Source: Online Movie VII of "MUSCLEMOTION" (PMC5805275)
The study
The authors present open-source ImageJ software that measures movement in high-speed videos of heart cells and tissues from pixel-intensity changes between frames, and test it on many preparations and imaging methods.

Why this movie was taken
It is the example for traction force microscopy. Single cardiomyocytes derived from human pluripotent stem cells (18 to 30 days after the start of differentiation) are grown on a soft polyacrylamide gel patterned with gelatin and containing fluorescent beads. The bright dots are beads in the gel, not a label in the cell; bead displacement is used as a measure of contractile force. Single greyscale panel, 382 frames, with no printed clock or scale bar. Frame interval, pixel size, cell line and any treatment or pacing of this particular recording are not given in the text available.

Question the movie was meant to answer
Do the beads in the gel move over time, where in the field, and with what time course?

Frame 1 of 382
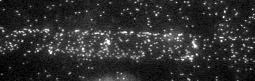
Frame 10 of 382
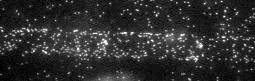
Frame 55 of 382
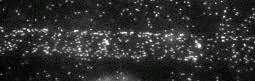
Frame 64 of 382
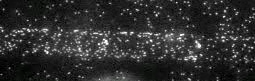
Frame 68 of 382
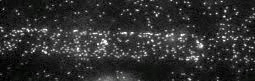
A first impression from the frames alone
Interior and ends load and unload out of step, tracing a loop each beat. SEEN (earlier measurements in the notes, with matched pairs such as 285/292 and 342/350): at a similar end displacement, interior beads are displaced a larger share during the pull than during release, in all six complete beats. ESTABLISHED: polyacrylamide is nearly purely elastic, so a single force pattern scaled up and down should give the same displacement pattern at the same end displacement. INFERENCE: the traction pattern itself differs between phases, for example because central sarcomeres activate and relax earlier, because cell viscosity or titin-like elements delay the ends, or because end adhesions slip or strengthen within the beat.

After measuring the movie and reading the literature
Gel under heart cell traces a beat loop
In six of six complete beats of one stem-cell-derived heart cell, gel under the inner part of the cell had moved further, for the same movement at the cell's ends, during the pull than during the release; what in the cell causes this is untested.

What could not be tested comes first. There is one cell, in one movie, with no second bead recording. No sarcomere or calcium image exists, and no passive gel was pulled as a control. The one independent check, whether gel beside the cell also shows the loop, found none and was too weak to decide.

What is seen is firm. A cell shortening on a soft gel drags it inward. If every part pulled with the same time course, the gel would keep one shape, larger or smaller. In 6 of 6 complete beats it did not. With the ends displaced by 3 px, inner beads stood at 2.11-2.16 px in the pull and 1.60-1.67 px in release. At 1 px the difference held in only 5 of 6. The first reader's pairs, 285/292 and 342/350, show it: the ratio falls from 0.72-0.73 to 0.55. A synthetic movie with one fixed pattern, noise, blur and compression gave almost no loop. A read-out delay would turn the loop opposite ways on left and right; both turn the same way.

The effect is small: about 0.2% of the variance. Nor is it a clean "middle first". Positions near x=102 and 150-174 rise and half-fall before the ends, but x=54-78 rises slightly later, the 84-102 segment starts late, and x=102-114 finishes falling later than the ends. The neutral point wanders about 7 px in the averaged beat.

That traction itself changes shape is an inference, about 80%. In a uniform linear gel a fixed pull pattern cannot give a loop. An elastic model fitted on the cell predicts the shape of the main motion off it (r 0.90-0.99) but misses its size in three of four rows, and the loop mode is not resolved there. Beads attached to the cell remain possible.

The cause is open. Segments of this cell that let go at different times is my choice (about 45%). Drag on the ends is close behind (about 35%): a single rate term halves the misfit, but left and right want opposite asymmetries. Adhesion slip has no support here.

The source paper uses the movie to show bead displacement as a force measure; Figure 3B plots a whole-field trace. The nearest paper opened, PMC13574337, shows sarcomeres out of step within such cells, with both static and random parts. What is left as new is the repeatable bead loop in this cell. My searches were few and matched titles and abstracts only.

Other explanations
1. Viscous lag of the ends (cell or adhesion drag), about 35%. For: one rate term cuts the residual from 0.100 to 0.049 px, an interior lead of 0.34 frame; separate constants for pull and release barely help the pooled fit (0.048). Against: residuals stay at 0.058-0.073 px on each side, and right (0.16 pull, 0.56 release) and left (0.43, 0.28) ask for opposite asymmetries. Not excluded.
2. End adhesions slipping or stiffening within the beat, about 5%. Not tested; beads return smoothly towards baseline.
3. Tracker bias, motion blur, codec, under 3%: controls give almost no loop. The original camera settings and codec are unknown.
4. Rolling shutter, under 3%: a one-way delay along x would turn the loop opposite ways on left and right; both turn the same way, and compared regions share rows.
5. Gel poroelasticity or other departure from a uniform linear gel, about 5%. Not tested.
6. Beads stuck to or inside the cell, reporting cell motion rather than gel, about 7%. For: no loop in off-cell gel rows. Against: the main motion continues smoothly into off-cell gel as an elastic model predicts in shape, and the predicted off-cell loop is near the noise.

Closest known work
NEAREST, opened: PMC13574337 (passages): iPSC cardiomyocytes on patterned gels of 5-85 kPa; sarcomeres in one cell move out of step in a tug-of-war, with a spectrum from static to stochastic heterogeneity. Same: uneven timing within a single cell on a soft gel, including static cases. Differs: sarcomere lengths, not gel beads, and an emphasis on beat-to-beat randomness. Left as new: only the repeatable bead loop and its size, in one cell.
PMC11208611 (passages): traction force on many hiPSC-CMs as per-cell totals; no regional loop in the passages.
PMC3357596 (passages): bead tractions between maximum and minimum frames only, so a loop could not appear.
PMC12736740 (word search): force and calcium in hiPSC-CMs; no hit on a loop or phase difference.
Not opened: PMC5884520 and PMC5874032 (single-cell and tissue traction force); PMC13335583 (traction force on viscoelastic gels). PMC5884520 could hold similar data.

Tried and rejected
Repeated frames: none. Tracker bias, noise, blur, JPEG and video compression: do not make the loop. A single-valued curved relation between end and interior: no improvement, residual stays 0.100 px. One constant time lead for the whole interior: rejected, since some inner positions rise or fall later than the ends. Using the absence of the loop off the cell as proof that it is not in the gel: rejected, because the elastic model predicts a signal near the noise there; using it as support is equally barred. A timing script failed on an indexing error and was rerun; two frame views failed on folder names. Traction in physical units: not possible without pixel size, stiffness and frame rate.

